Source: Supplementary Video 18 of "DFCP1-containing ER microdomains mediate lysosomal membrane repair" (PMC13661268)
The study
The authors damage lysosomes in cultured human cells, mainly with LLOMe, a compound that rapidly and specifically damages lysosome membranes, and use live imaging to study how the cell responds. One protein they follow is DFCP1, an ATPase with an ER-targeting domain and two FYVE domains that bind the lipid PI3P; it was already known from autophagy.

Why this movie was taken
It compares DFCP1 with and without SAR405, an inhibitor of the PI3P-producing kinase PIK3C3/VPS34. U2OS DFCP1-knockout cells stably express mNeonGreen-tagged DFCP1, the only marker shown; signal appears dark on a light background. Left panel: LLOMe (250 µM). Right panel: SAR405 (5 µM per the figure legend) plus LLOMe. The caption gives one frame every 20 s for 30 min on a DeltaVision OMX V4, but the printed clock (apparently min:s) runs to at least 45:00. The exact frame of LLOMe addition is not certain. Scale bar 5 µm.

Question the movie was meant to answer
How does the distribution of DFCP1 change over time after LLOMe, and does inhibiting PIK3C3 make any difference?

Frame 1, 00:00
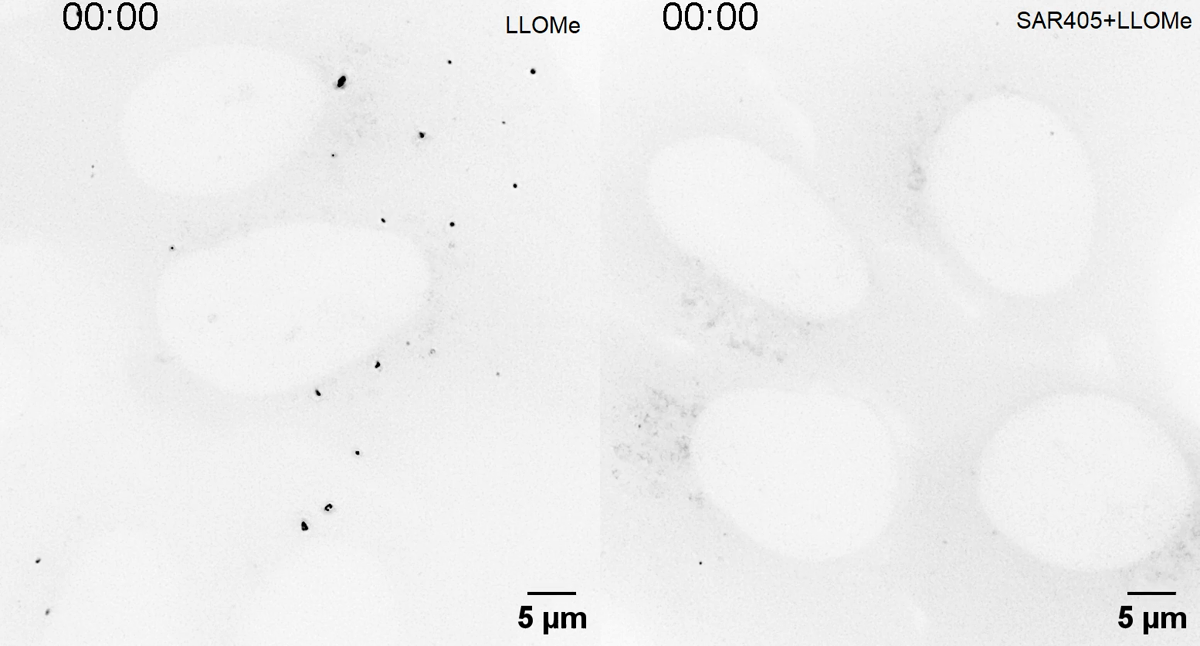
These U2OS cells carry DFCP1 as their only mNeonGreen-tagged protein, replacing the endogenous copy. DFCP1 can sit on ER membrane through its ER-targeting domain and bind PI3P through its two FYVE domains. In starvation autophagy it is known to gather at omegasomes, PI3P-rich ER sites where autophagosomes form. LLOMe enters lysosomes, where cathepsin C converts it into membrane-damaging polymers. The experiment asks whether DFCP1 responds to that damage, and whether it needs PI3P made by VPS34, which SAR405 blocks.

At the start, most DFCP1 is spread faintly through the cytoplasm and kept out of the nuclei, which appear as pale ovals. In the cells without inhibitor, some DFCP1 is also concentrated in scattered compact puncta, probably basal omegasomes or other PI3P-bearing membranes. A very early LLOMe response cannot be excluded, because the moment of addition is uncertain. A few fainter spots look ring-like, as if DFCP1 coats small vesicles.

With SAR405, such strong puncta are nearly absent, and DFCP1 shows weak, mottled patches beside the nuclei, possibly Golgi or ER membrane. This fits puncta that depend on VPS34 even before obvious damage, though these are different cells. No lysosome marker is present, so damage itself is invisible here.

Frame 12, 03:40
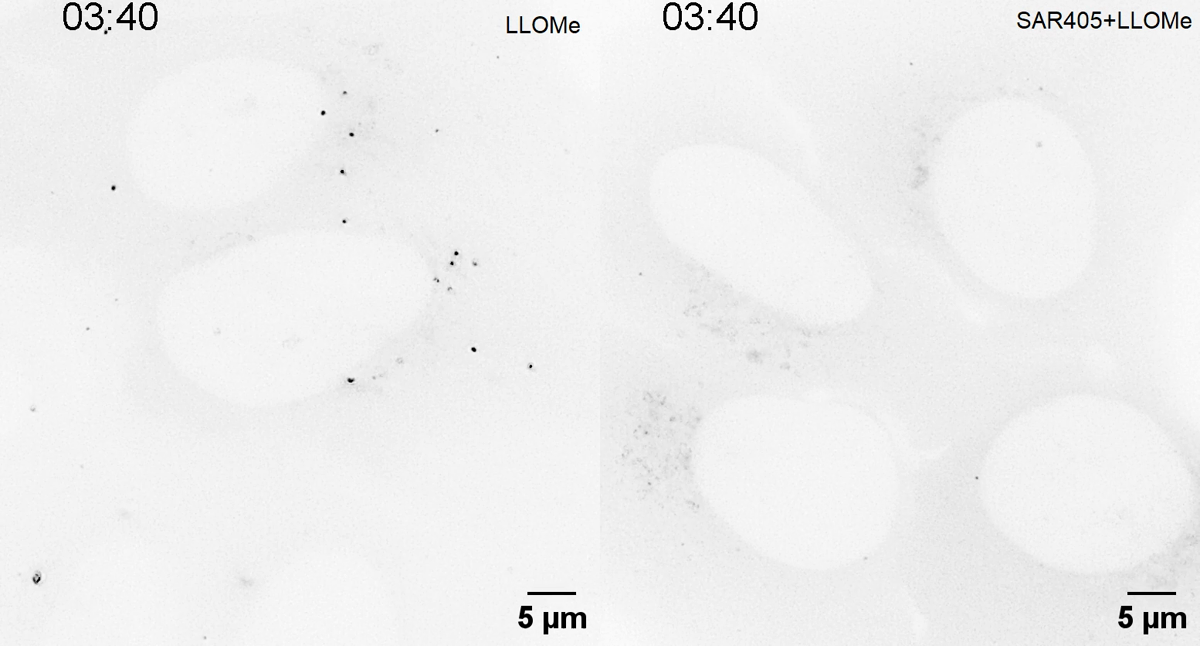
DFCP1 is turning over at individual sites, without yet mounting a cell-wide response. In the cells without inhibitor, the large punctum beside the upper nucleus holds through about 01:20, then shrinks and is gone or reduced to a small dot by 03:40. A neighbouring one enlarges by 00:40, resolves into two spots by 02:00 and then fades, while the pair below the middle nucleus is lost within two minutes. New, mostly smaller puncta appear near both nuclei, so the overall number changes little.

Assembly and loss over minutes resembles the omegasome cycle known from starvation, in which DFCP1 gathers where PI3P is made and leaves as the site collapses. This supports the earlier basal-omegasome reading, although some spots may simply have moved out of focus.

With SAR405, DFCP1 stays in weak perinuclear patches with only occasional tiny dots, consistent with new bright sites needing fresh VPS34-made PI3P. Either lysosome damage has not begun, or DFCP1 has not yet responded to it.

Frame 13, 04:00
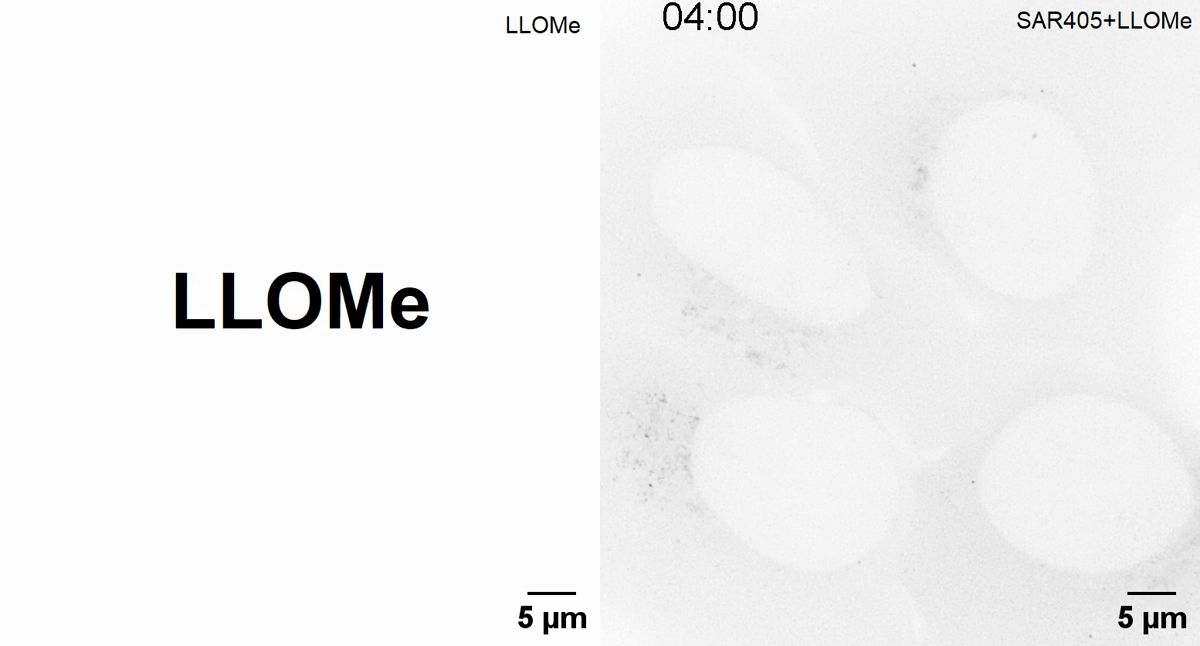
LLOMe is apparently being added to the cells without inhibitor now: a title card naming the drug replaces their image, so DFCP1 cannot be followed there in this frame. If the card marks addition, the puncta that formed and faded up to 03:40 were a pre-damage baseline. This corrects the first note's allowance for an early LLOMe response and strengthens the reading of basal turnover, probably at omegasomes, although nothing in this frame tests whether those sites need PI3P. Any later response should be judged against that small set of short-lived sites. LLOMe must still enter lysosomes and, as known from other work, be polymerised there by cathepsin C before the membrane breaks (PMC12871838), so some delay is expected.

In the SAR405 cells, DFCP1 stays in the same weak patches beside the nuclei with a few tiny dots, essentially unchanged over 20 s. No card has appeared for these cells, so they may not have received LLOMe yet, and their quiet state does not yet test whether a damage response needs VPS34.

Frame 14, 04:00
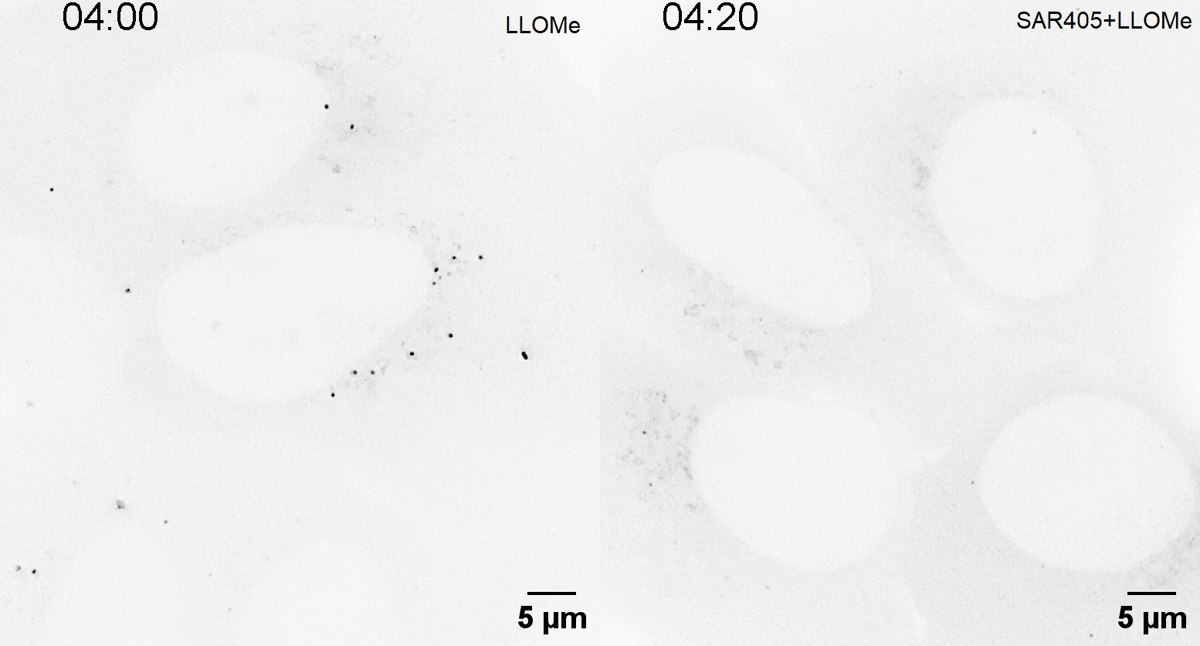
The cells without inhibitor are back in view, and DFCP1 has not yet mounted a cell-wide response. It still sits in roughly twenty compact puncta, mostly along the right and lower sides of the middle nucleus with a pair beside the upper one, and the rest is faint in the cytoplasm. This number matches the turnover seen before the card, so these are probably still basal PI3P-rich sites, likely omegasomes. If the card marks addition, this is the first view after LLOMe. The drug would have had little time to reach lysosomes and be processed by cathepsin C, so a lack of response is expected and says nothing yet about DFCP1's sensitivity to damage. These cells' clock reads 04:00 against 04:20 for the SAR405 cells, so response times should be read from each clock separately.

With SAR405, DFCP1 remains in weak perinuclear patches with a few tiny dots, essentially unchanged. No LLOMe card has appeared there, so the VPS34 test has probably not begun.

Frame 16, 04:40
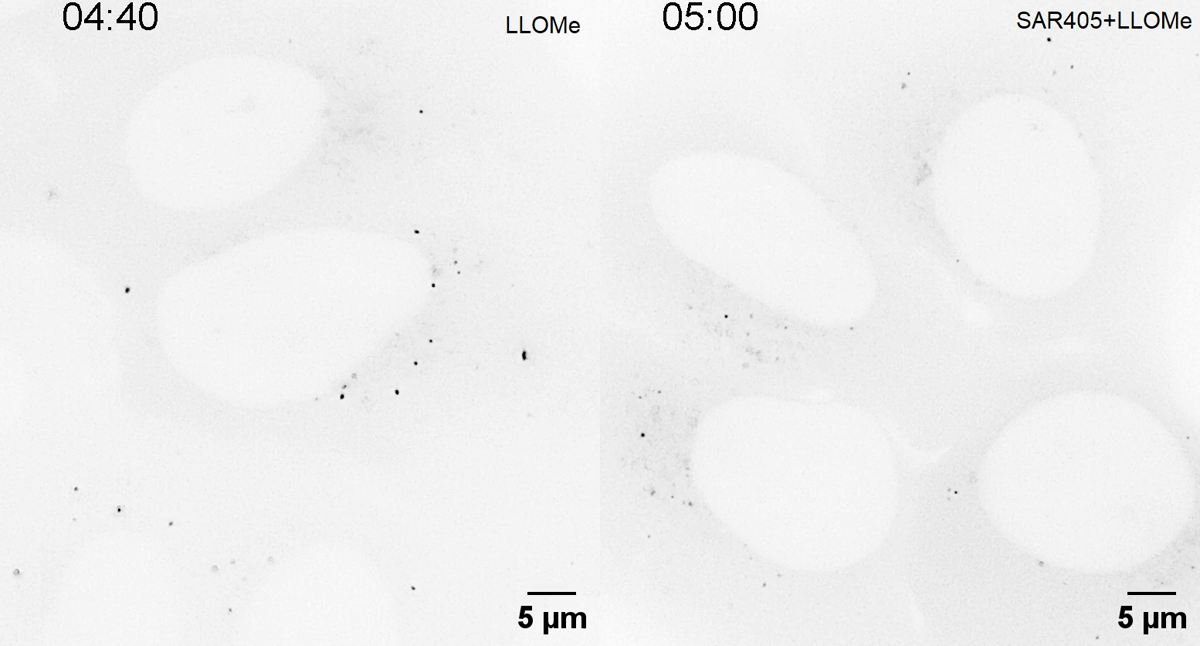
DFCP1 is beginning to concentrate at new small sites in the SAR405 cells, while the cells without inhibitor show little net change. With SAR405, compact dots strengthen or appear over two successive frames, among the weak perinuclear patches and beside the lower right nucleus, with a few more above the upper right nucleus by 05:00. This departs from their quiet baseline and suggests that LLOMe may already be acting there despite the missing card, so the last note's view that the VPS34 test had not begun is now doubtful. If these dots persist, DFCP1 can gather with VPS34 inhibited, perhaps through residual PI3P or a PI3P-independent contact. A small focus shift could also reveal spots.

Without inhibitor, DFCP1 keeps exchanging among sites: the pair beside the upper nucleus fades by 04:20, others persist beside the middle nucleus, and a few small, partly ring-like spots appear near the lower nuclei. These could be coated vesicles, but the change barely exceeds basal turnover.

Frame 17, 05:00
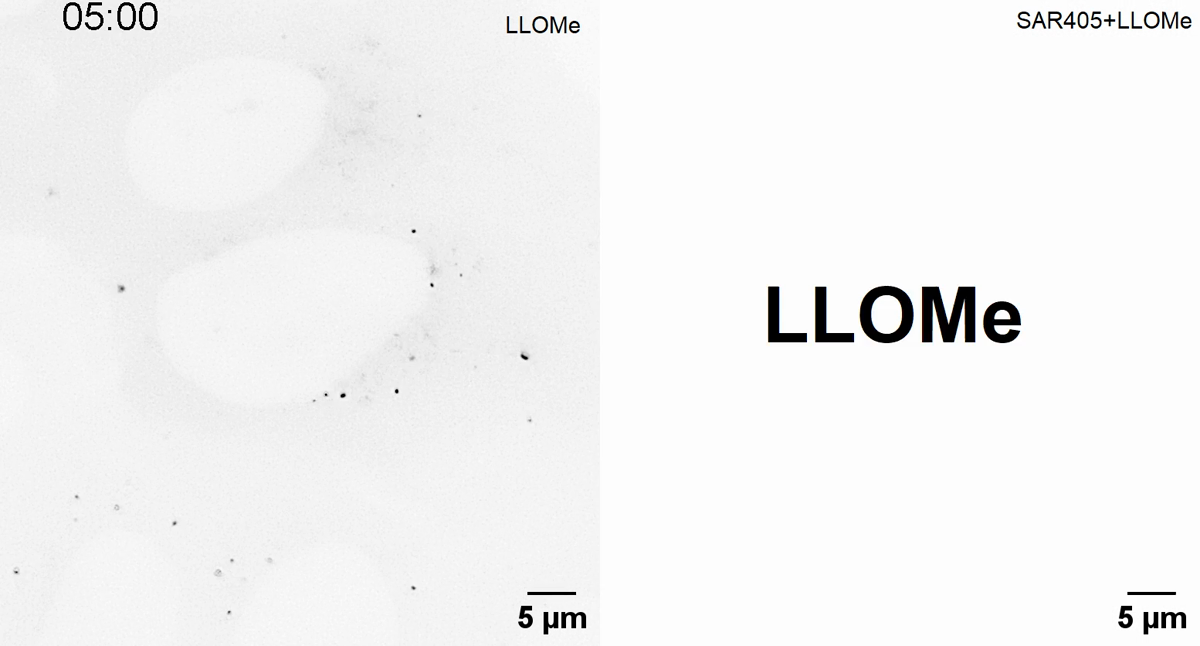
LLOMe is apparently reaching the SAR405 cells only now, since the drug's title card replaces their image just after their clock read 05:00. The dots that strengthened there over the last two frames therefore probably preceded damage, so the previous note's suggestion that LLOMe was already acting looks wrong. They belong to the baseline, and show that a few compact DFCP1 sites can exist with the inhibitor present, perhaps on residual PI3P or through PI3P-independent binding. The VPS34 test starts here, about a minute later by the clocks than in the other cells.

Without inhibitor, roughly a minute after their own card, DFCP1 still shows only exchange among individual sites. Most puncta beside the middle nucleus persist, while one or two there fade. Near the lower nuclei, a compact spot now looks fainter and ring-like, possibly an omegasome opening out, though defocus could do the same. The number of sites has not clearly risen, so no damage response is evident yet.

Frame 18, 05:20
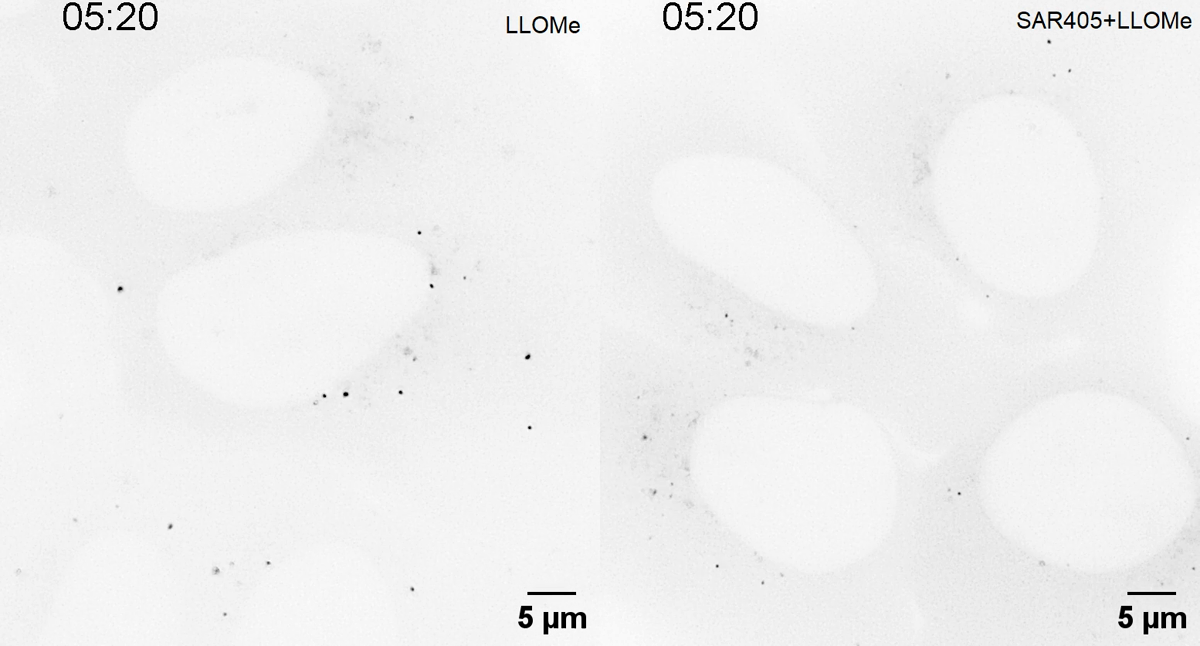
DFCP1 has still not mounted a damage response in either set of cells. The SAR405 cells are back in view just after their LLOMe card, with DFCP1 in weak patches beside the nuclei plus scattered compact dots, including one beside the lower right nucleus and a few above the upper right one. This resembles their state before the card, so these dots are best counted as the inhibitor-treated baseline. LLOMe has probably had too little time to be processed in lysosomes.

Without inhibitor, the main puncta around the middle nucleus persist, and DFCP1 sites elsewhere sharpen or fade without a clear rise in number. Near the lower nuclei, one faint ring-like spot now appears compact and another is lost, so the last note's opening omegasome was more likely a focus effect or a small moving vesicle. Both clocks now read 05:20, although the cards put LLOMe addition about a minute later with SAR405.

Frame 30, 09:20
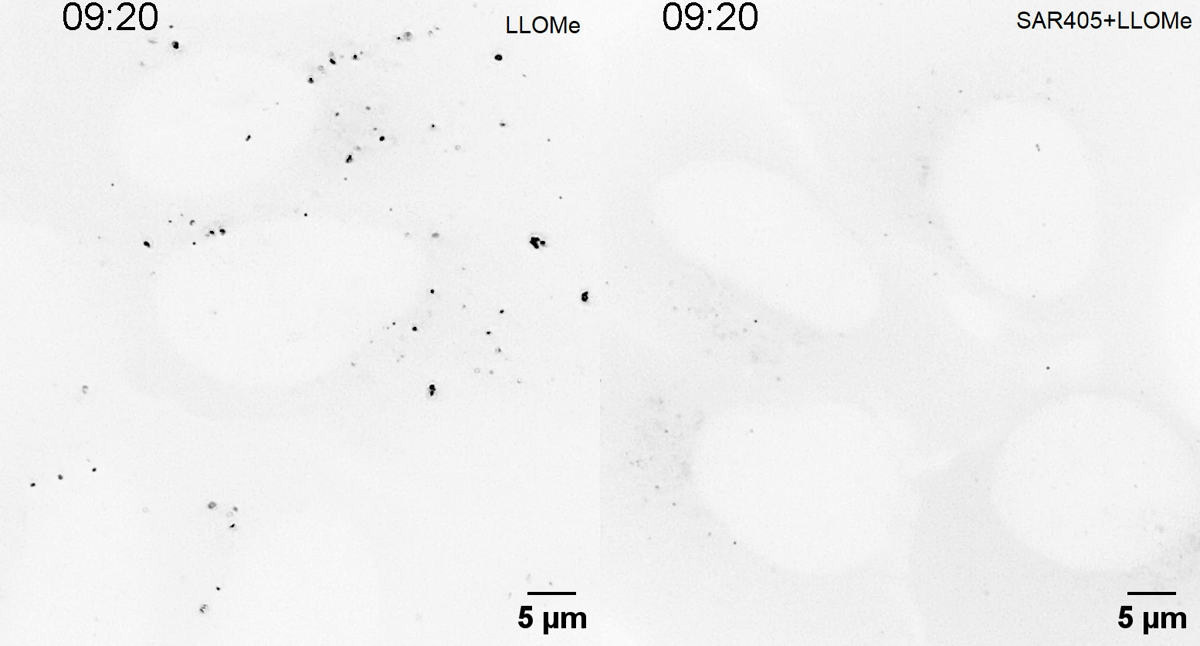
DFCP1 now mounts a cell-wide response in the cells without inhibitor. Baseline sites keep coming and going up to 07:40, with about twenty bright ones at any time. Their number then climbs clearly from 08:00, about four minutes after the LLOMe card, and has more than doubled by 09:20. Individual sites also grow: a faint spot beside the middle nucleus becomes a bright, multi-lobed cluster within about two minutes, larger than baseline puncta.

Above the upper nucleus, a compact DFCP1 site at 07:00 draws out into a line about 4 µm long by 08:00, shortens by 08:20, and splits into spots that become small rings by 09:20. This could be a tubule pulled from a membrane and retracting, or ER stretched along one. Several small rings suggest DFCP1 coating vesicles, perhaps damaged lysosomes, though ER-derived omegasomes remain possible without a lysosome marker.

With SAR405, tiny DFCP1 dots peak at about twenty near 06:20 and halve by 09:20, about four minutes after that card. Uninhibited cells were already responding by an equal delay, so recruitment probably needs VPS34-made PI3P, although a slower response remains possible.

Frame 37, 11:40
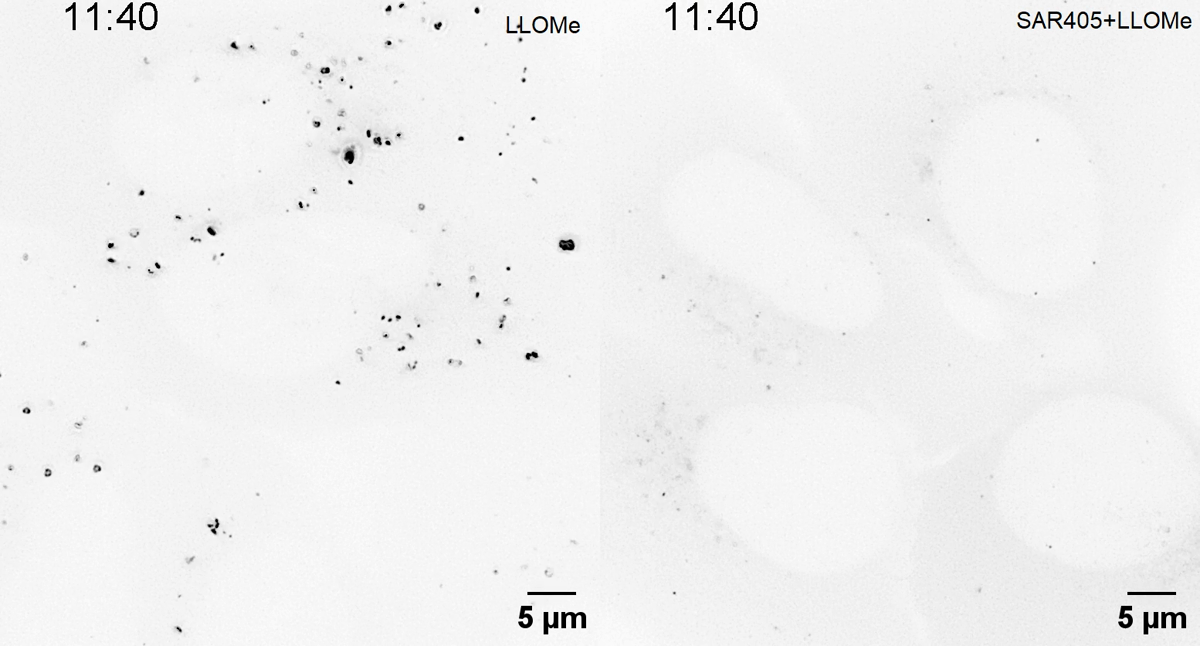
DFCP1 recruitment keeps spreading through the cells without inhibitor, and bright sites now number about four times the baseline. New sites appear around both upper nuclei and in the lower cells, while a site beside the upper nucleus grows from a modest punctum into one of the brightest by 11:00. The large multi-lobed cluster persists and shows a paler interior at 11:40, so DFCP1 may coat the surfaces of several adjoining vesicles.

Individual sites still turn over: a bright punctum below the middle nucleus shrinks after 10:20 and is only a faint, ring-like remnant by 11:20, and a small dot nearer that nucleus also becomes a ring. Growth is therefore a net gain of sites over losses. The rings fit DFCP1 on damaged lysosomes or ER wrapped around them, but also omegasomes.

With SAR405, DFCP1 shows only weak patches and tiny dots nearly seven minutes after the card, well beyond the roughly four-minute delay of the uninhibited cells. This makes simple lateness less likely and strengthens dependence on VPS34-made PI3P, assuming comparable damage.

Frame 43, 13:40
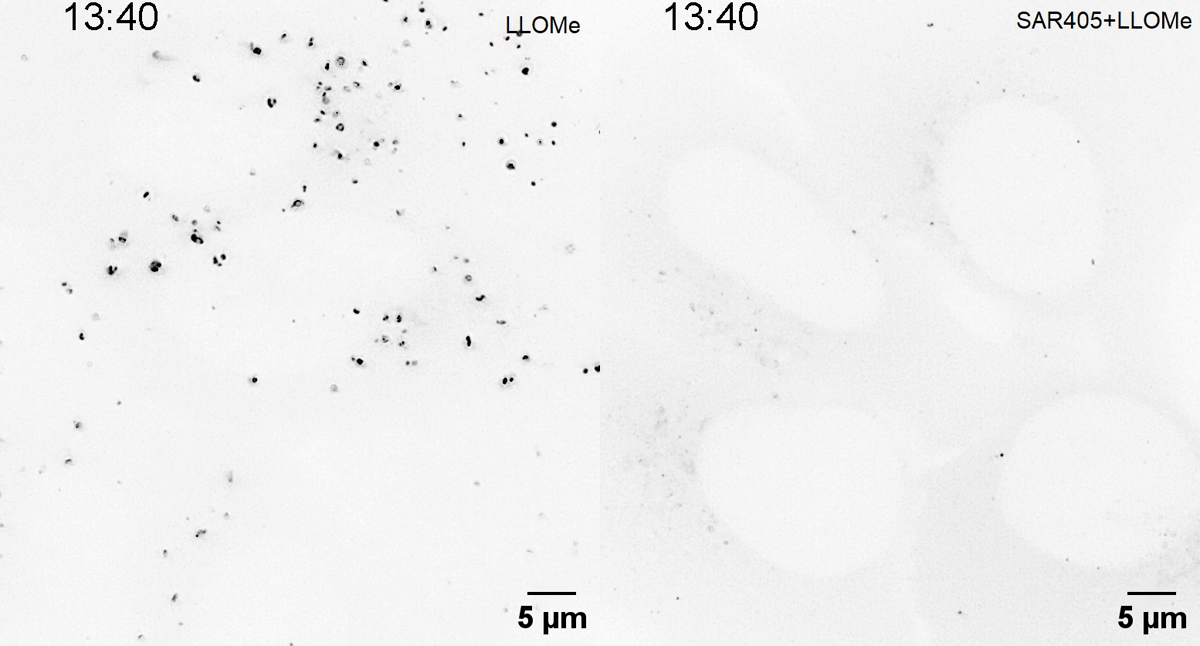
DFCP1 recruitment in the uninhibited cells is now a cycle of assembly and release, with many sites active but few lasting. The large multi-lobed cluster to the right of the middle nucleus opens into a ring by 12:20, then fades in place to a trace by 13:40, about five minutes after it became bright. The bright site beside the upper nucleus holds until about 12:40, then shrinks and is lost among smaller spots. Meanwhile, sites left of the middle nucleus enlarge and others appear below it, so overall recruitment stays high.

Neighbouring sites remain sharp while the cluster fades, arguing against a general focus change, although it could have moved in depth. DFCP1 probably leaves as local PI3P is consumed or the membrane is remodelled; whether that marks lysosome repair cannot be told here.

With SAR405, DFCP1 keeps its weak patches more than eight minutes after the card. A faint dot beside the lower right nucleus becomes a tiny ring at 13:20 and a dark, compact spot at 13:40, so single sites can still assemble with the inhibitor present, but too few to count as a cell-wide response.

